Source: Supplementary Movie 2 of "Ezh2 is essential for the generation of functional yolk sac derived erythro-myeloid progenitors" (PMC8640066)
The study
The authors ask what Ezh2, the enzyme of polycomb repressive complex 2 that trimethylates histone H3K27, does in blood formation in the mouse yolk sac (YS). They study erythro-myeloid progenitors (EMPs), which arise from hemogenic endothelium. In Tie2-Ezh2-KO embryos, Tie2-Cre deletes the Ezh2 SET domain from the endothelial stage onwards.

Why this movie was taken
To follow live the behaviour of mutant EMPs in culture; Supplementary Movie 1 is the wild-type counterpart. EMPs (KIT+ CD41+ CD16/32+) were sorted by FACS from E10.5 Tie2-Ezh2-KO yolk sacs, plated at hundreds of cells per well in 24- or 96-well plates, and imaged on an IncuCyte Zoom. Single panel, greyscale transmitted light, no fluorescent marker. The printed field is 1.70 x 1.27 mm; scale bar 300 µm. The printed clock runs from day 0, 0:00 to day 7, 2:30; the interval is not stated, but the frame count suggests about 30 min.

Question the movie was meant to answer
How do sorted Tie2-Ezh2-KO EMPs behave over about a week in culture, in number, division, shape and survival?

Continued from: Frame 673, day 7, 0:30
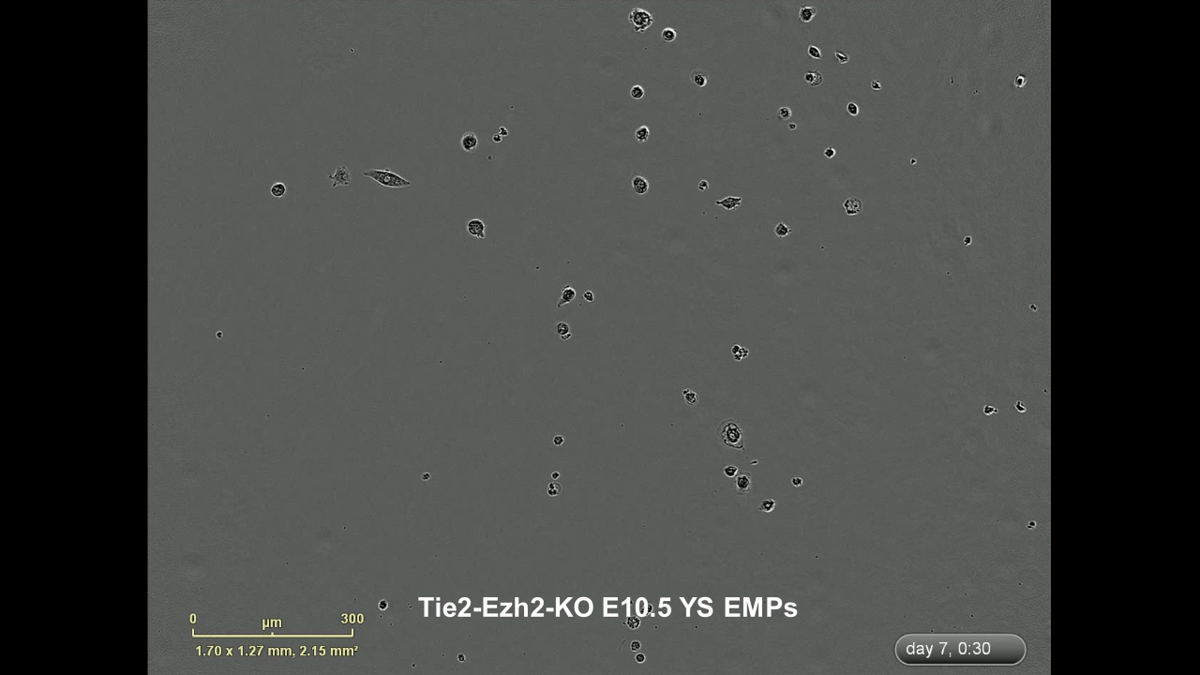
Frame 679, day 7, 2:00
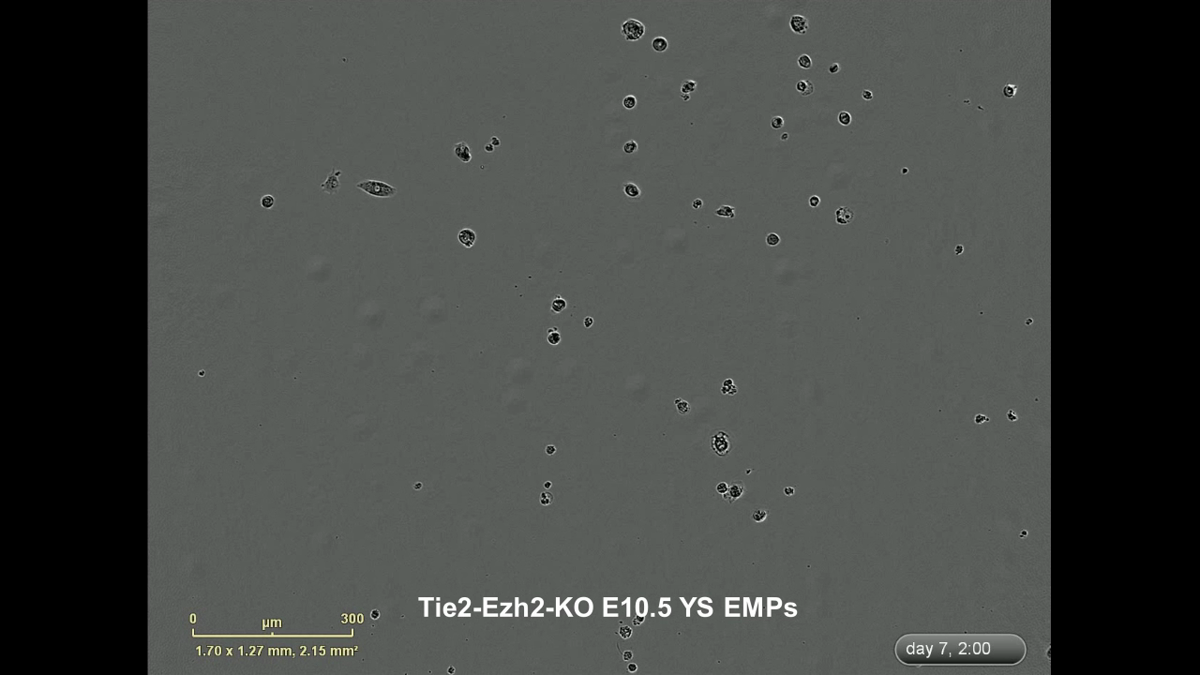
The mutant EMP culture nears the end of the week with slightly under 50 bodies and no division in this interval, and its cells mostly retract. The lower-right flat cell pulls in its broad fringe to a knobbly outline, the upper-left spindle shortens from about 90 to 70 µm, and the upper central cell loses its tail by 1:00. Two tapered cells near the top also become compact. One ragged cell beside the upper-left doublet spreads and rounds within an hour, so turnover of actin and adhesions continues, although many retractions together could also reflect ageing medium.

The lower central cell's side lobe shifts from below to above the body, fitting cortical blebbing or a mobile attached fragment rather than cytokinesis.

The berry-like mass drifts a further 50 µm or so toward the lower-right group, and smaller bodies move about 15–30 µm the same way past nearly stationary cells. Loss of attachment, rather than crawling, explains this best, and suggests the mass is no longer a living adherent cell. Early expansion followed by survivors that divide very rarely fits myeloid-like maturation or stress.

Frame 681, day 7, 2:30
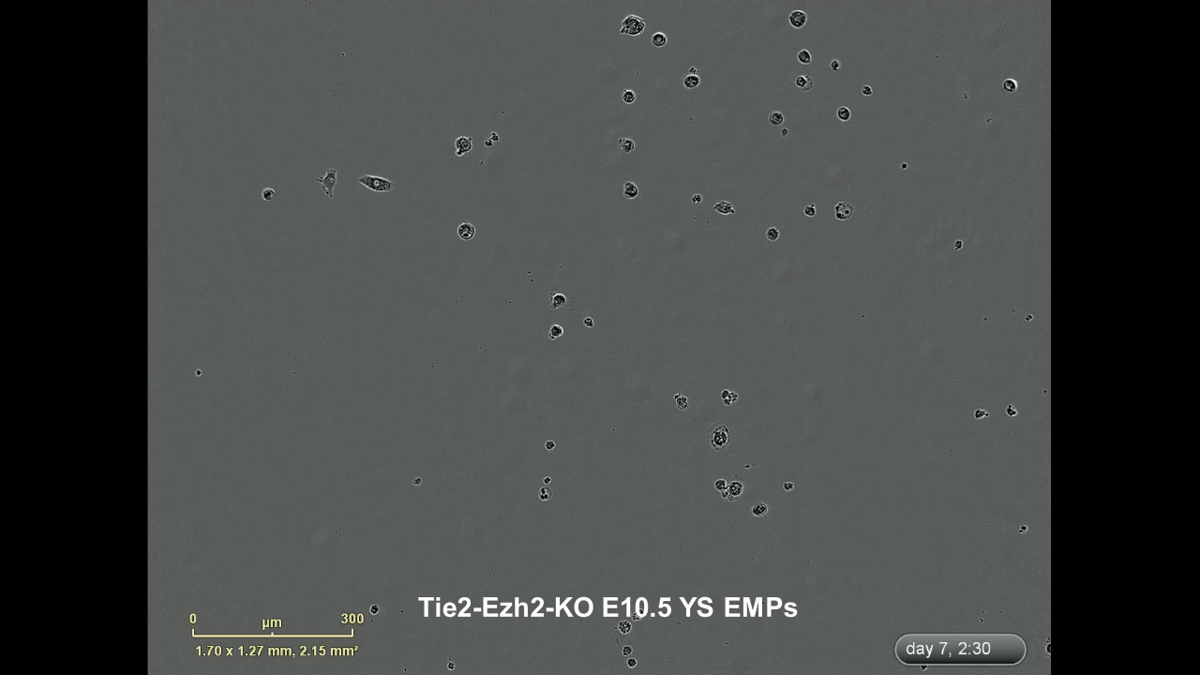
The mutant EMP culture ends with slightly under 50 bodies and no division in this half hour, but its survivors are still remodelling adhesion. The knobbly lower-right flat cell regrows a thin, smooth fringe, and the ragged cell at the far upper left lengthens into a spiky, three-armed shape. The spindle beside it shortens a little, while the ragged cell next to the upper-left doublet rounds up with a small bud. Such opposite changes within 30 minutes weaken my suggestion that ageing medium caused a general retraction, and instead fit cell-by-cell actin and integrin turnover.

The lower central cell's side lobe returns below its body, supporting reversible blebbing over cytokinesis. The berry-like mass moves a further 30 µm or so along the same path and now lies just above the lower-right group, as expected of a detached, drifting body.

Over the week, these EMPs expanded for about three days, then persisted as motile, shape-changing cells that almost never divided. In the wild-type movie the field fills with well over 2,000 cells by this time, so the stall is not a general limit of this culture and is probably due to Ezh2 loss. Macrophage-like maturation is probable but unproven, since wild-type cells also flatten, branch and enlarge.

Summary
Normally, EMPs combine cytokine-supported division with differentiation into blood lineages, while PRC2 keeps inappropriate genes silent through H3K27me3. These Ezh2-mutant EMPs began as about six small, round, mostly single cells. They divided visibly from day 0, 4:00 to day 3, 8:00, including one flat, adherent cell that rounded, split and respread. Field occupancy reached about 18 at 21:30, nearly 40 by day 1, 19:00 and 55–60 by day 2, 16:30, with migration contributing and the later totals including remnants.

Growth stalled between day 2, 16:30 and day 3, 14:30, and numbers then fell to slightly under 50. Only one later division was seen, on day 5, 9:00. From the first day some cells polarised, crawled or spread; by days 4–7 survivors repeatedly switched between round, ragged, spindle and stellate forms, often within 30–60 minutes, consistent with actin and adhesion turnover. Some cells collapsed, broke into lobes or ballooned and probably died. Macrophage-like maturation is plausible, but stress, mast-cell or megakaryocyte fates remain possible.

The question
The movie answers most of the question. Tie2-Ezh2-KO EMPs survive plating, divide and expand for two to three days, then persist for four days with almost no division (day 0, 4:00; day 2, 16:30; day 3, 14:30; day 7, 2:30). The wild-type movie starts with about a dozen cells and has a similar number to the mutant at 21:30, but about 150 at day 1, 19:00, about 500 at day 2, 16:30 and over 2,000 at the end. The mutant defect is therefore failure to sustain expansion from the second day, not failure to start. Early deaths, including daughters lost soon after division, and later cell-cycle exit could both contribute. Motility and reversible shape change are clear, but wild-type cells also flatten, branch and enlarge, so shape alone is not a mutant trait. Exact division and death rates and lineage are not measured, because cells enter and leave the field, sampling is half-hourly and markers are absent; one field per genotype also cannot represent all wells.

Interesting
First, growth stops although the machinery of division works. Mutant cells, even a flat one, complete cytokinesis on days 0–3, and one does so on day 5. I am confident of these divisions and of the stall, but not of its mechanism. FUCCI with a caspase reporter in both genotypes would separate cell-cycle exit from death after division.

Second, surviving round cells become larger: their typical width grows by about 8 µm over the week, and the largest exceed 30 µm. Growth without division could mean macrophage or megakaryocyte maturation, polyploidy or senescence. Enlargement is fairly certain; its cause is not, and large cells also occur in the wild type. DNA content, F4/80, CD42b and senescence staining would help.

Third, mutant cells may clear their dead. On day 4 a stellate cell touches a fixed cluster at 12:30 and again its last remnant at 17:30, and each time material is gone half an hour later; a flat neighbour appears to absorb a fragmenting cell between 9:30 and 15:00. Confidence is moderate, because uptake is not resolved. The berry-like mass, by contrast, persists for days, then comes loose near day 6, 23:30 and drifts, so it is probably dead. Annexin V and pHrodo imaging with dense tracking would test both readings.

